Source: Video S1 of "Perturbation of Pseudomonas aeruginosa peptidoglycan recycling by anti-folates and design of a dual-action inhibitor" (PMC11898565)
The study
The authors ask whether folate metabolism and cell wall (peptidoglycan) metabolism are connected in the Gram-negative, rod-shaped bacterium Pseudomonas aeruginosa. They use bioinformatics, light microscopy and combinations of drugs and mutants. Trimethoprim (TMP) is an antibiotic that inhibits dihydrofolate reductase, an enzyme of folate synthesis.

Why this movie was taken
It is part of the first description of how TMP-treated cells look under the microscope. The strain is probably PAO1, as in the matching still images, but this is not stated for the movie; nor is the TMP dose. For the still images, cells were grown in LB with TMP, washed, and placed on M9 + glucose agarose pads under a coverslip (60x oil objective); the movie was probably prepared the same way. It is a single greyscale transmitted-light panel with no fluorescent marker. One image was taken every 15 s; 16 frames, so about 4 min in all. No printed clock or scale bar, and no untreated control in this file.

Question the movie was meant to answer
What, if anything, happens to individual TMP-treated cells over a few minutes, and does it differ between cells in the field?

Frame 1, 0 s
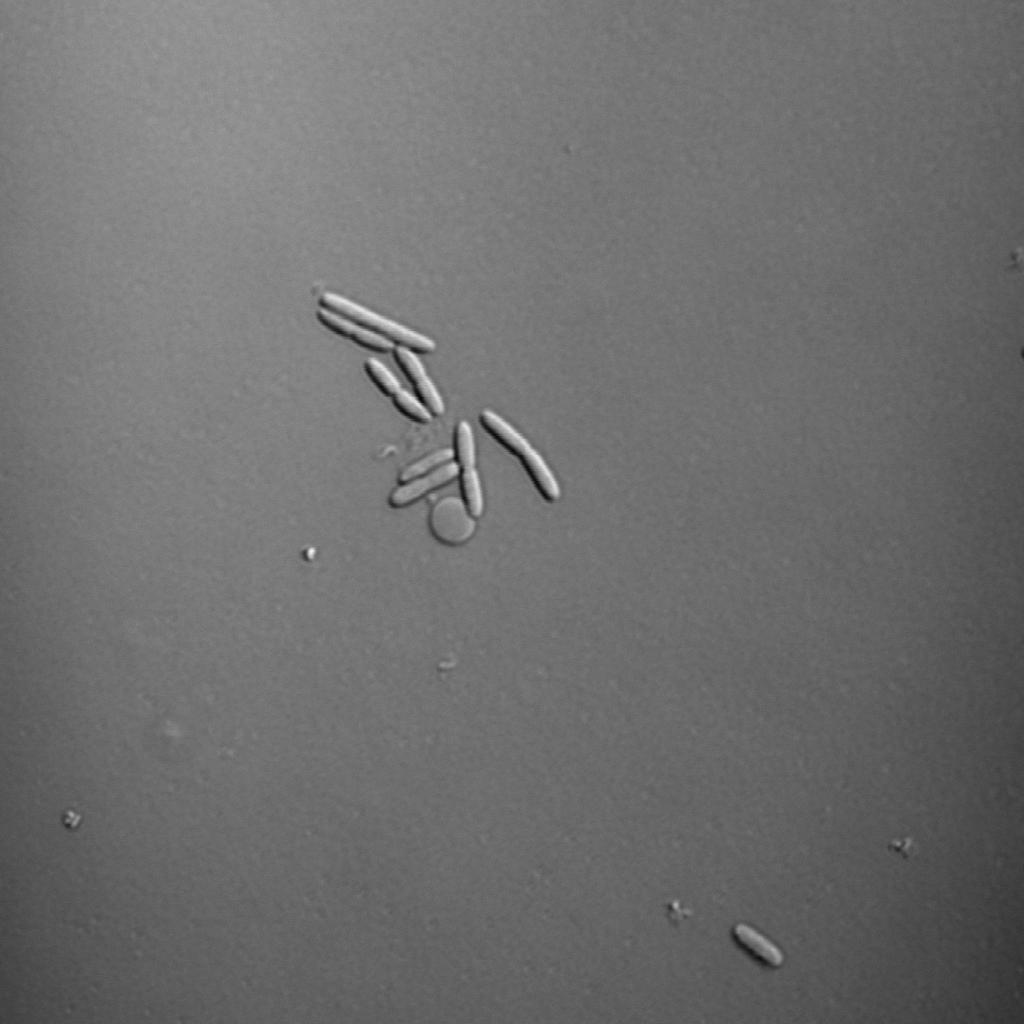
These are *Pseudomonas aeruginosa* cells, which normally keep their rod shape because a thin peptidoglycan mesh, held between the inner and outer membranes, restrains turgor. To grow, a cell must cut that mesh and insert new material in balance, along its sides and then at the midcell septum. Trimethoprim blocks dihydrofolate reductase, so tetrahydrofolate runs short, and with it the one-carbon units for thymidylate, purines, glycine and methionine. The classic consequence is stalled DNA synthesis, often with filamentation. The movie asks whether the envelope also suffers, and whether every cell responds alike.

Most cells here still have a wall that holds their shape: eight rods in the cluster and a short one lying apart keep smooth outlines. Several are pinched at midcell, so they had begun dividing; some are long, but without an untreated control I can't attribute that to the drug. One cell has evidently lost its rod shape. It is smooth and round, about three times a rod's width, and the end of a constricted neighbour lies within its outline. Its low contrast suggests dilute or flattened cytoplasm. Probably its wall was breached or removed, leaving membrane tension to round it up. Faint debris nearby may be remains of lysed cells, but its origin wasn't filmed.

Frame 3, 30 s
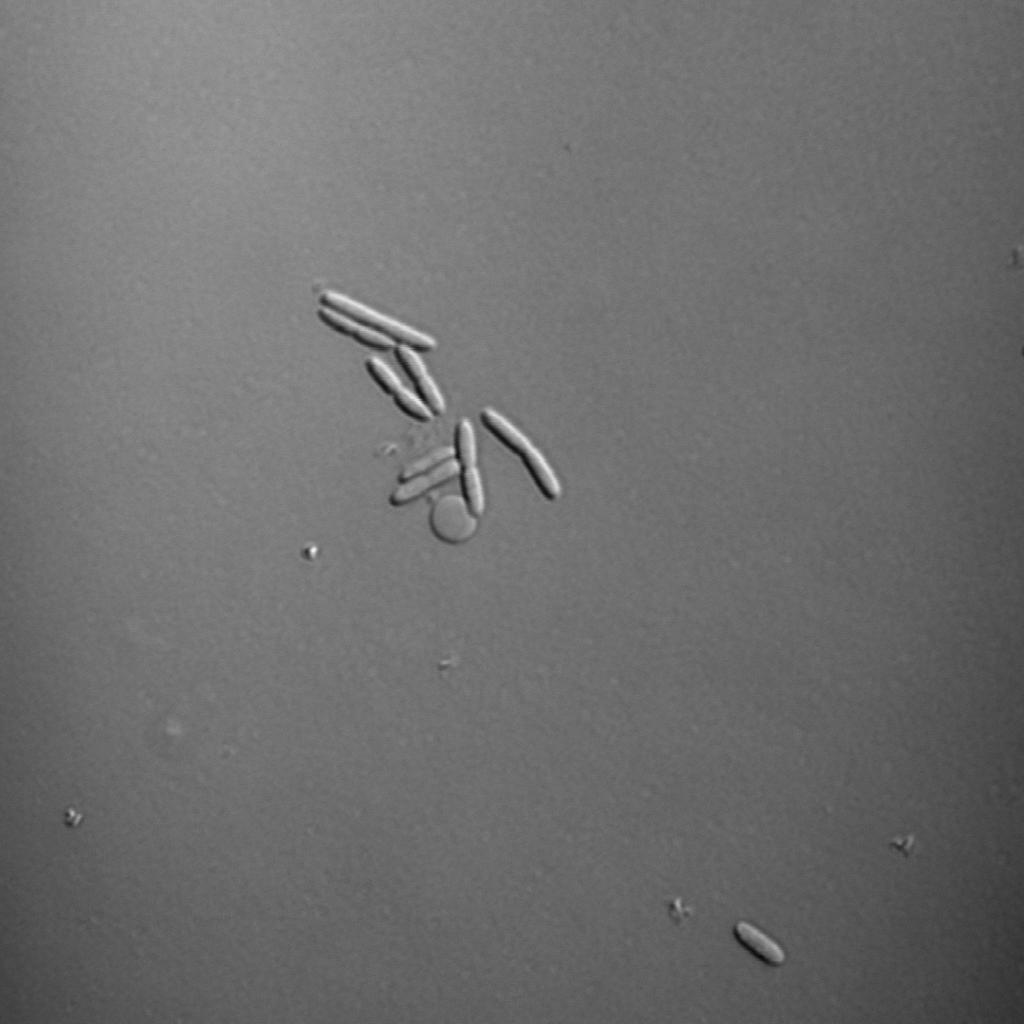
The spheroid is holding steady: over 30 s it neither swells measurably, shrinks nor bursts, and its edge stays smooth around the neighbour's pole. Whatever converted it from a rod was over before filming began. It has probably come near a balance between osmotic water entry and the resistance of its remaining envelope, although an already leaky, pressure-free ghost could look just as still. Its persistence therefore doesn't show that it is alive.

The rods keep their shape too, so their peptidoglycan mesh is largely intact; that doesn't prove that it still carries turgor, because an emptied sacculus can also stay rod-shaped. The midcell constrictions do not visibly deepen, but that says little about whether TMP has stopped growth or division: even a healthy cell doubling in about half an hour would lengthen by only about 1% in this time. The two short rods beside the spheroid look paler than the others, but they lie nearly along the axis on which this relief-type contrast is weakest at a cell's flanks, and their ends are almost as contrasty as other rods' flanks. Their paleness is therefore no sign of thinned cytoplasm. A tiny nub lies between the spheroid and the nearer of these two rods; I can't tell which cell it belongs to.

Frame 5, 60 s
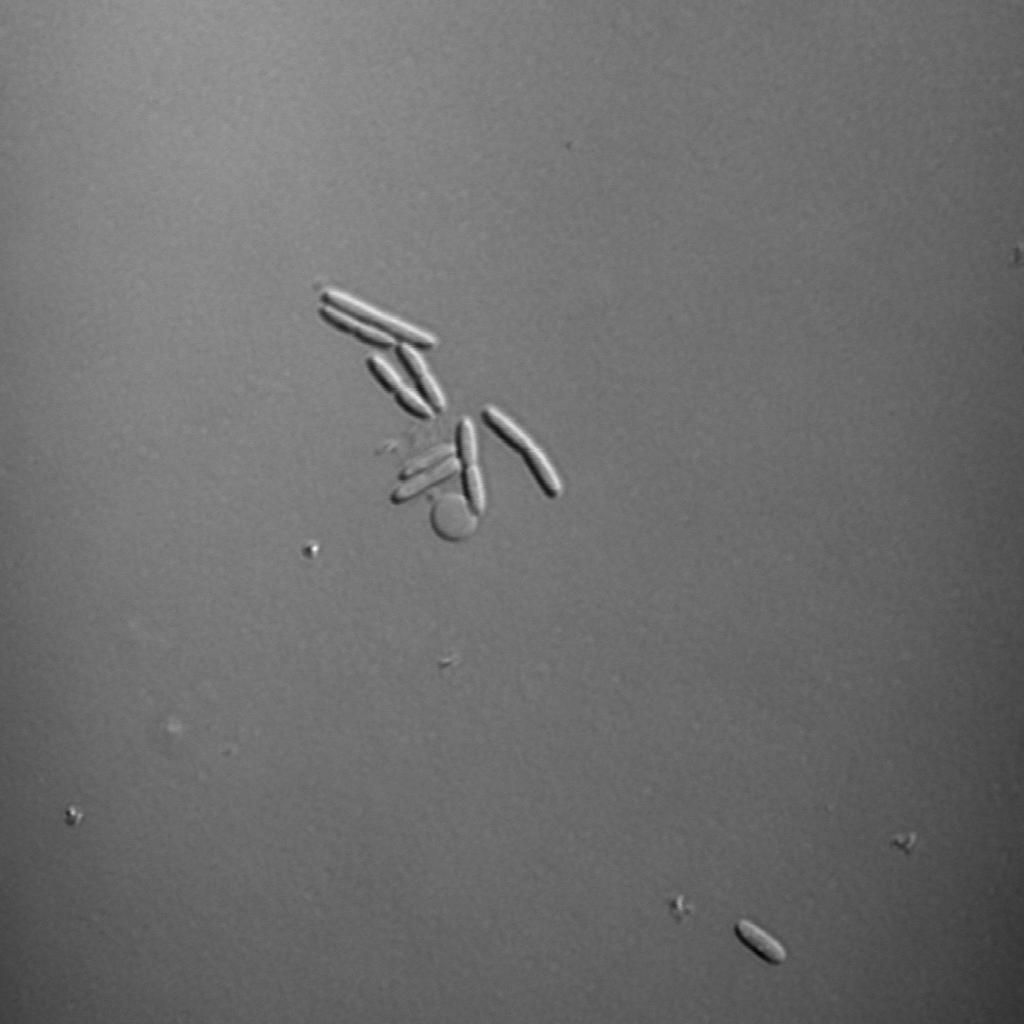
No cell changes state in this interval. The spheroid keeps its diameter and smooth edge, and every rod keeps its outline, so whatever damage is present is neither spreading from cell to cell nor running to lysis on a scale of seconds. In *P. aeruginosa* biofilms, most round cells formed by sudden wall loss burst within a minute, though a minority last longer, and round cells kept out a DNA dye until they burst, so their membranes were intact [PMC4834629]. This one has already lasted a full minute, with either a membrane still holding solutes near osmotic balance or a sealed but inert remnant. The nub beside it neither grows nor detaches, so there is no sign of active blebbing.

The constricted neighbour is kinked at its midcell constriction, and the half that meets the spheroid is angled away from the other. The kink holds steady over the minute. It may be the dividing cell's own shape, or the spheroid may be pressing that half aside; nothing here separates the two.

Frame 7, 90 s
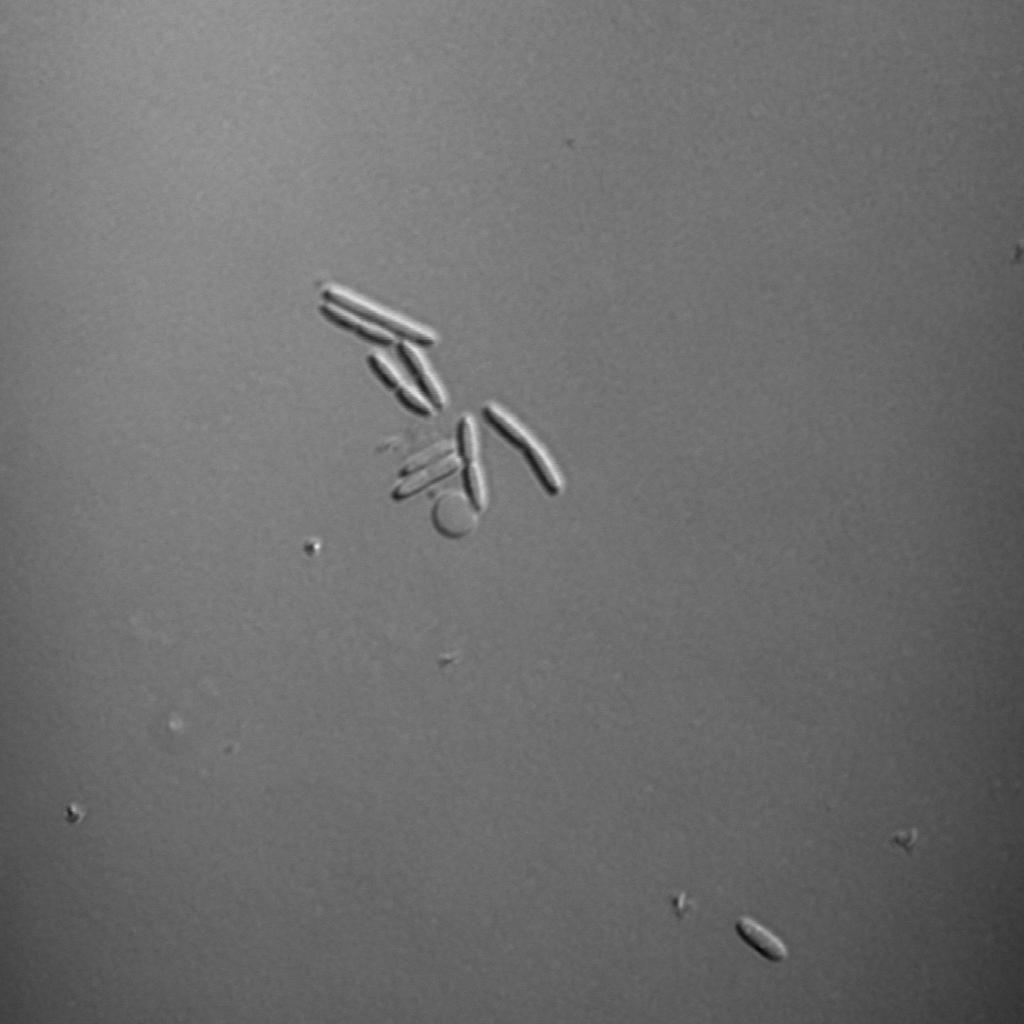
The cells remain in the same states: the spheroid keeps its diameter and every rod keeps its outline and constrictions. The spheroid's edge and the rods' flanks soften slightly together, with a focus shift across the field, so I don't read this as thinning cytoplasm or a changed envelope.

The spheroid's size hints at how it formed. If it is a true sphere, its surface area is roughly that of the longest rods here, but it encloses about twice their volume. A long cell could therefore have rounded up with little new membrane once its wall gave way, taking in water and diluting its cytoplasm, which would fit the low contrast. Its nearly even interior, with contrast concentrated at the rim, hints that it may be partly flattened under the coverslip, in which case less or even no extra volume is needed. In biofilms, the rods that became round were frequently longer than their neighbours, and some were dividing [PMC4834629]. The parent cell wasn't filmed here, so this stays a guess; a shorter parent would have needed extra membrane. Its steady size now argues against continuing net water uptake.

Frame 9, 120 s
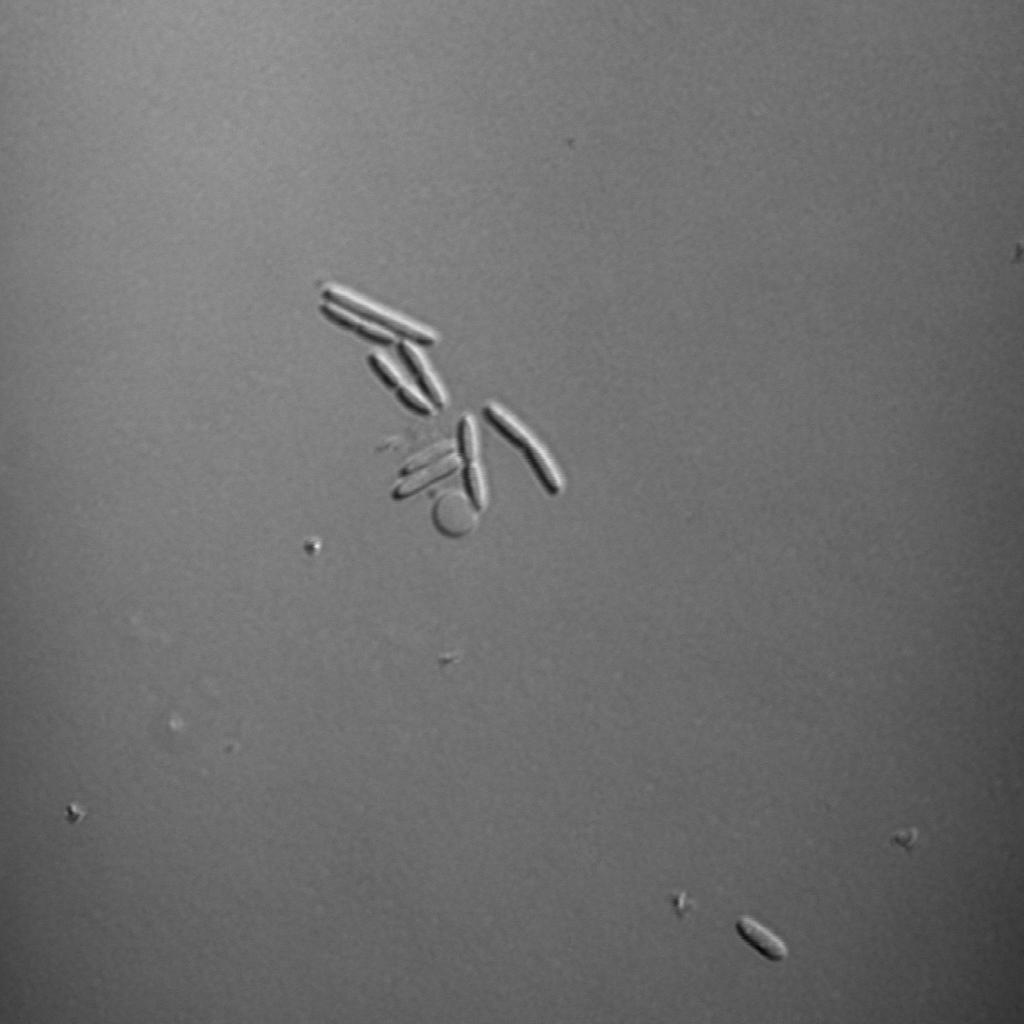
No cell changes state in this interval either. The spheroid keeps its diameter and smooth edge, and the rods keep their lengths, constrictions and bends, including the shallow midcell bend in the long rod beside the cluster. Over two minutes the difference between cells is therefore a stable one: a single cell has lost its shape while neighbours touching it have not, which points to a failure within that cell rather than something passed on by contact.

The stillness fits what these cells have probably been through. If they were washed and moved to M9 glucose as for the still images, little free drug remains, but the pad also supplies no thymidine, purines or amino acids to bypass depleted folates. Growth and wall synthesis could thus stay slow, with little to push a weakened wall to failure. That is a guess, as healthy cells would also look nearly unchanged over 30 s.

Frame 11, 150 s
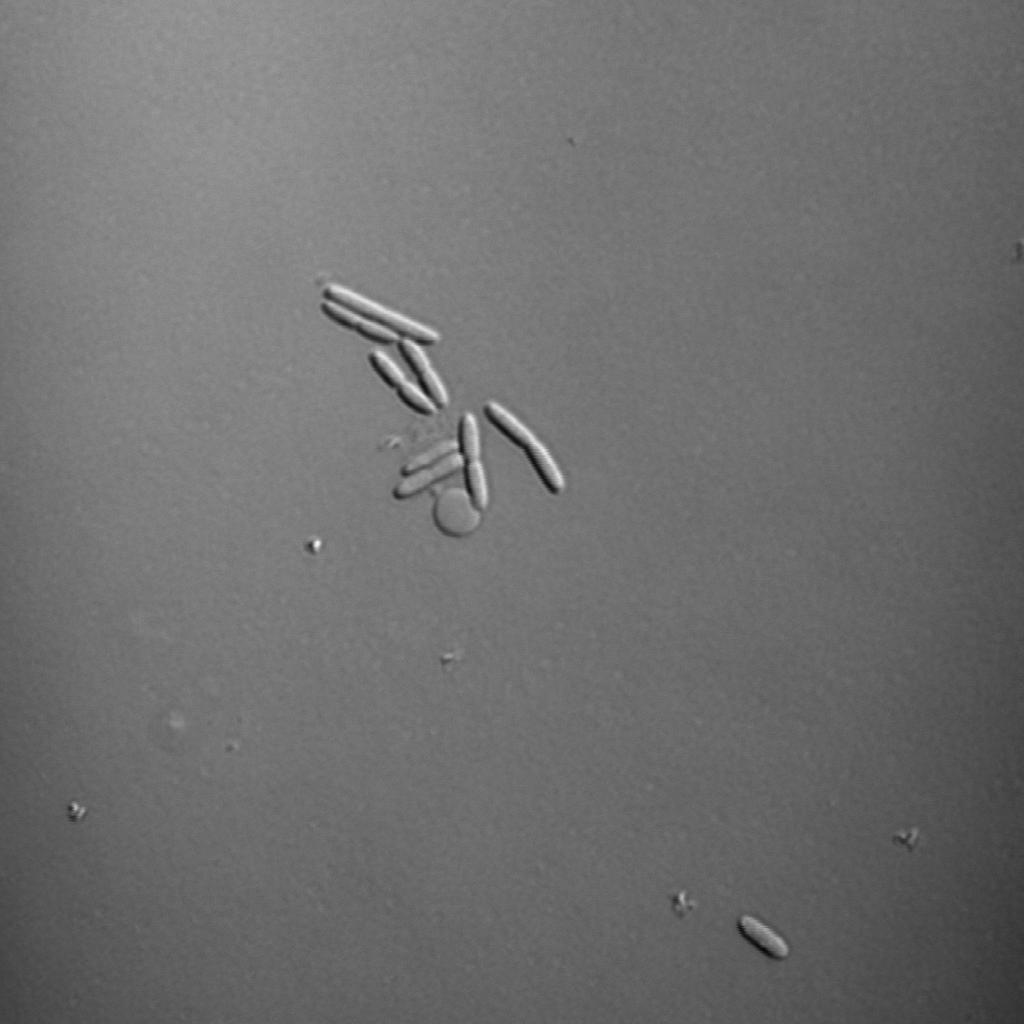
The cells stay in the states they held before, with one soft spheroid among rods that keep their shape. The spheroid looks slightly wider than at 120 s, but focus sharpened across the field at the same time, and its width now matches that in the similarly sharp views of the first 30 s. It has therefore taken up no measurable net water in two and a half minutes, and shows no slow swelling toward a breaking point.

The sharper view again shows how the spheroid meets its neighbour, with the rod's pole within the spheroid's outline. Either a soft, wall-deficient envelope is yielding around a stiffer pole, or the two simply overlap in depth. The neighbour's pole keeps its shape either way, and the kink at its constriction is as it was at the start. That constriction, and those of the other pinched rods, look crisper without measurable deepening, so I see no septation progressing.

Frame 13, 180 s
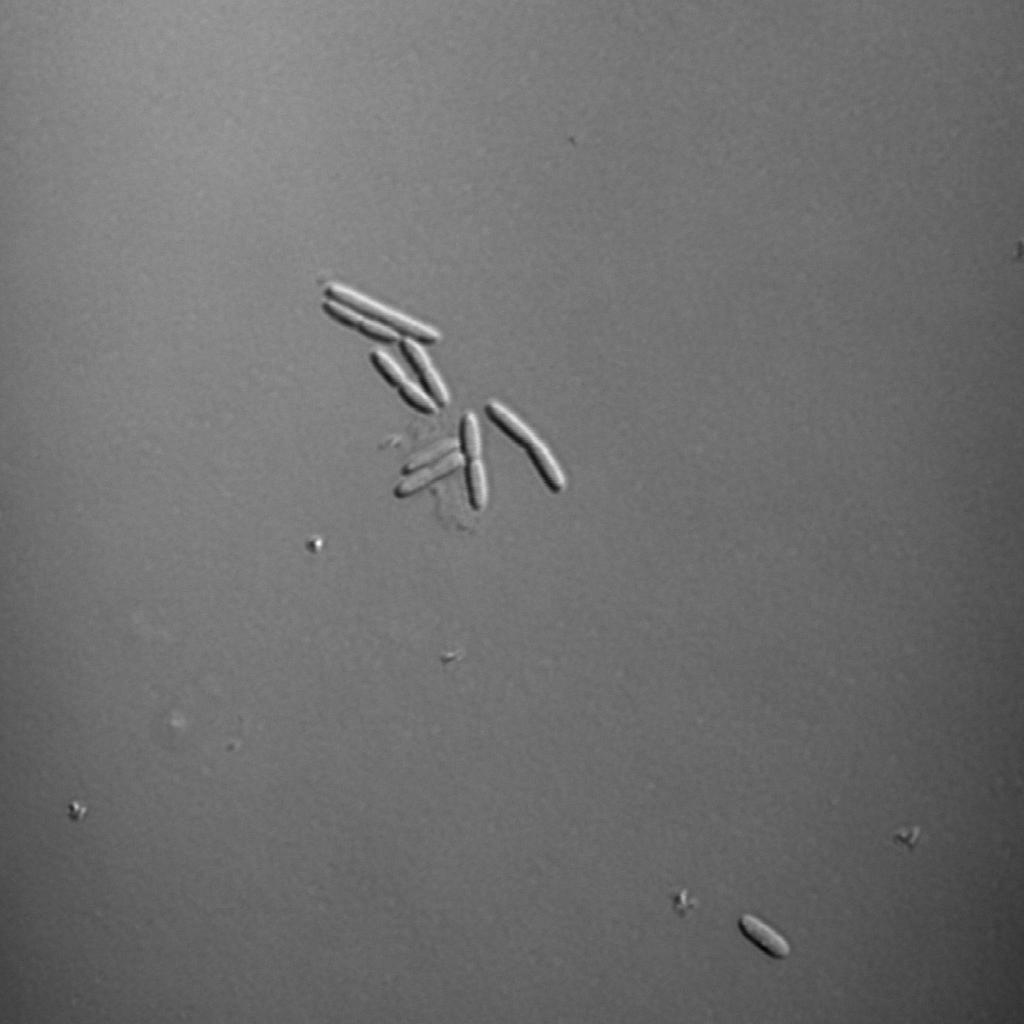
The spheroid has lysed. Its outline is intact and no wider at 165 s than at 150 s, yet by 180 s the round cell is gone, leaving only thin, ragged material between the nearer pale rod and the constricted neighbour. Loss within a single 15 s interval, without visible shrinking, fits a membrane tearing and releasing its cytoplasm, and the residue argues against the cell simply drifting away. With too little wall to bear load, its envelope was probably near its limit: lipid bilayers without spare area rupture at about 2–4% area strain [PMC8564416], although in other wall-less Gram-negative cells the outer membrane is thought to carry turgor [PMC8853513]. A small osmotic or mechanical push could then suffice.

The lysis also moves its neighbour. The half of the constricted cell that met the spheroid swings slightly into the vacated space while its midcell shifts the other way, so the kink at the constriction begins to straighten; the long rod alongside stays put. Probably the spheroid had been pressing against this pole, so they were in contact rather than merely overlapping in depth, and it was stiff enough to push back. A retracting membrane could instead have pulled the pole inward. Pressing would make an already leaky ghost unlikely, though survival until rupture isn't proved. The residue resembles the debris beside the pale rods, making earlier lysis there more plausible. The neighbour's pole emerges whole and the other rods keep their shapes, so the failure remains confined to one cell.

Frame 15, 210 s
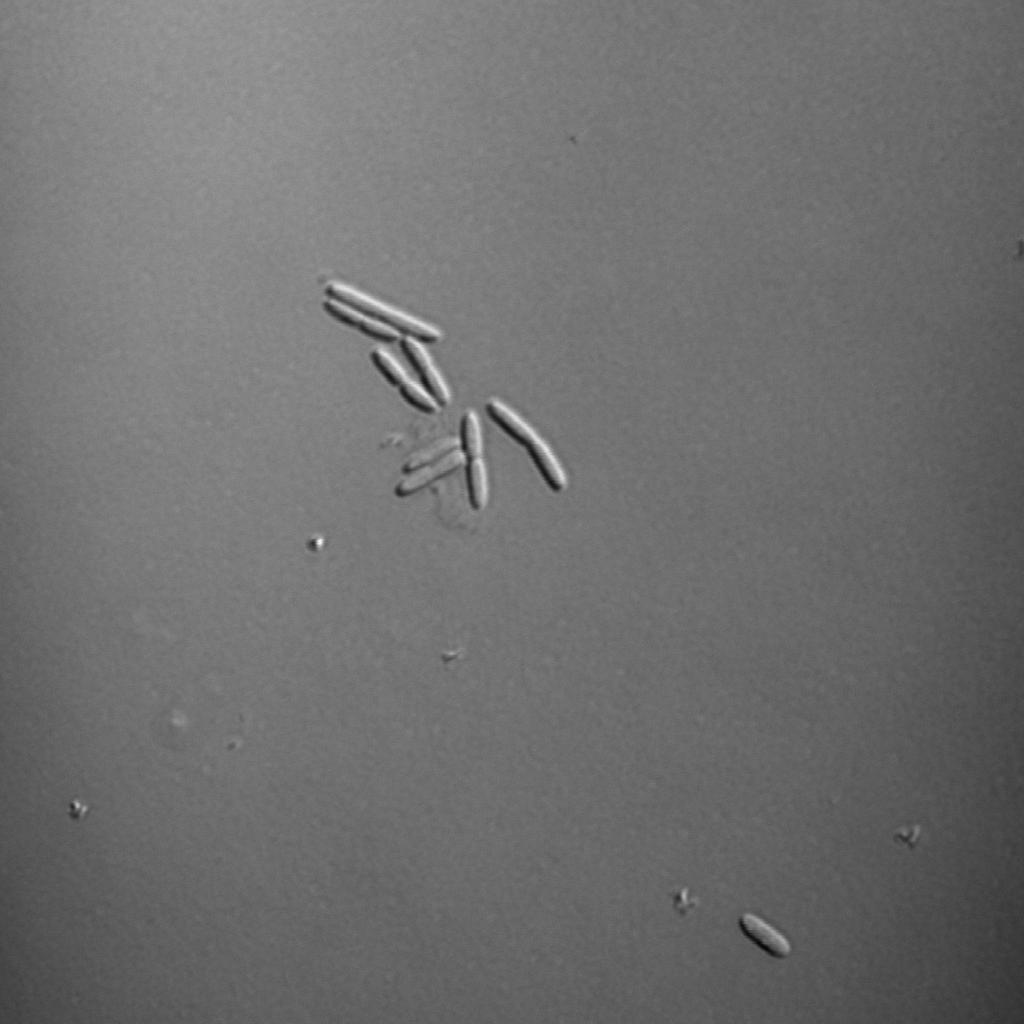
The lysed cell doesn't recover: its envelope neither reseals into a sphere nor disappears. A faint, ragged film remains within the old footprint, bounded by a thin curved edge between the nearer pale rod and the constricted neighbour. It becomes smoother and fainter by 195 s and then holds, while the older debris nearby does not fade, so loose membrane is probably settling. The soluble cytoplasm probably dispersed at rupture, leaving membrane and other insoluble remnants on the pad.

The constricted neighbour goes on straightening at its constriction, mostly by 195 s, as it relaxes into the freed space; its half beside the film has now swung about 4° since before the lysis. The rods show no rounding, bulging or lysis, so released contents cause no visible harm to touching neighbours within 30 s.

What stripped the wall remains open. Starved wall synthesis is one possibility. Another is DNA stress from folate depletion: in other *P. aeruginosa* work, DNA damage can induce a phage-type endolysin that digests peptidoglycan, rounding cells before explosive lysis, usually within a minute [PMC4834629]. This spheroid lasted at least 165 s, long for that route but not outside it, and the movie shows no molecular marker to separate these routes.

